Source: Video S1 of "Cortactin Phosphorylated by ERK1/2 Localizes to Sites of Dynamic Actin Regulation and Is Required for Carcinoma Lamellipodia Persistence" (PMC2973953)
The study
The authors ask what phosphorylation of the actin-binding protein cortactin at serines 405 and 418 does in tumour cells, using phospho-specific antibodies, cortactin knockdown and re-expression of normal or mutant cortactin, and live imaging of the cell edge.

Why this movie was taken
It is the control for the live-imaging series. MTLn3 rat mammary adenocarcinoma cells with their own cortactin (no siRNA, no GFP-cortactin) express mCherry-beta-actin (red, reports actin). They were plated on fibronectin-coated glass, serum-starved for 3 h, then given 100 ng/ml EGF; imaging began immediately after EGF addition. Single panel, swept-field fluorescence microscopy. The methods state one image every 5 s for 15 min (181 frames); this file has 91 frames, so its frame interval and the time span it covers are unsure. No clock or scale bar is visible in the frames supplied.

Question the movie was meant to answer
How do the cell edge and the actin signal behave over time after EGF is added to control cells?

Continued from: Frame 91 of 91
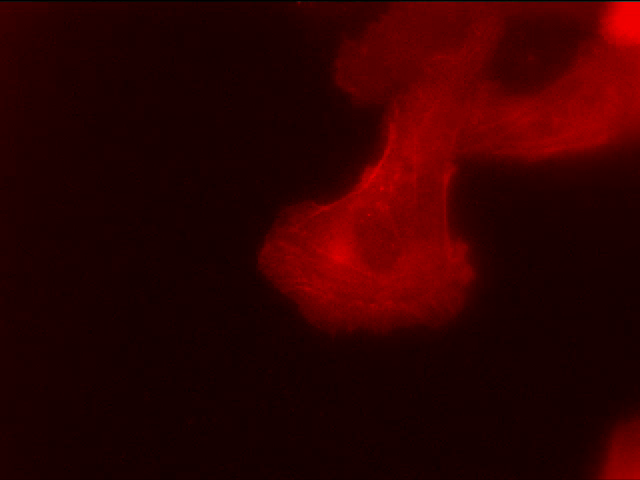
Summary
EGF receptor signalling is known to drive cofilin- and Arp2/3-dependent actin assembly, with cortactin stabilising branches. In this cell, the margin begins ragged (frame 1). Scattered bulges merge into a smooth front by frame 10, and a broad, thin lamellipodium extends well beyond the transverse actin bundle by frame 19, when the fan covers about 40% more area than at the start. Early ruffle-like mCherry-actin clusters fade behind it. Advance stalls by frame 29 as lobes join, then the front retracts unevenly through frames 41–60, leaving the fan roughly 10% above its starting area. Afterwards its area stays within a few percent, while protrusion is local and brief: at the bundle's corner (68–75), then in the side lobe (83), which scallops and draws back by frame 91. The main front ends near its starting position. Probably assembly first outpaces retrograde flow and contraction, then roughly balances them. Image brightness is reset about every 7.5 frames, which equals 15 images if the file keeps every second one; this favours 10 s spacing, so frames 19, 60 and 91 fall at about 3, 10 and 15 min. A 5 s spacing (1.5, 5 and 7.5 min) is not excluded.

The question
The movie answers this partly. The edge responds clearly in two phases: broad spreading (frames 10–19), then stalling, retraction (29–60) and local, short-lived protrusion (68–91) with little net advance. The actin signal is less clear. Ruffle-like clusters appear around frame 13 and fade by 19; a fine rim appears at frame 10, but no strong, lasting one accompanies the advance. Brightness cannot be read as polymer: it fades slowly, probably by bleaching, and jumps at regular steps (such as 53–54, 68–69 and 83–84) in all cells and the background alike, so those jumps are neither focus changes nor biology. Without a pre-EGF or unstimulated sequence, spreading cannot be firmly assigned to EGF, and unstimulated protrusion–retraction cycling is common in MTLn3 cells (PMC3850953). One closely followed cell gives no variation. Cortactin phosphorylation is not observed; comparison needs the knockdown and mutant movies.

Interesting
1. The body's concave edge on the side-lobe side slides outward between about frames 20 and 60, as the front shrinks. The actin cable lining it is present from early on and travels with it, while a thin sheet spreads beyond it and then withdraws (about 30–55). The cable stands out more along part of the edge from frame 60. The cell may redistribute spread area while moving, and perhaps reinforcing, an existing contractile border. The slide is certain; reinforcement is not. Test with myosin light chain and paxillin imaging, and ROCK inhibition.

2. The single transverse bundle of frames 1 and 19 loses its outer end between about frames 29 and 51, keeps its inner part to about frame 60, then gives way to streaks (75) and several finer arcs near the corner (91). It may split, or new arcs may form from retracting lamellipodium. Loss of the outer end is fairly certain; the mechanism is not. Test with TIRF imaging and photoactivatable actin.

3. An actin focus stays beside the nuclear shadow throughout. It could be a centrosomal or recycling-compartment actin pool, bundle convergence or thick cytoplasm. Its presence is certain, its identity is not. Test with pericentrin, Rab11 and phalloidin staining, plus a volume marker.

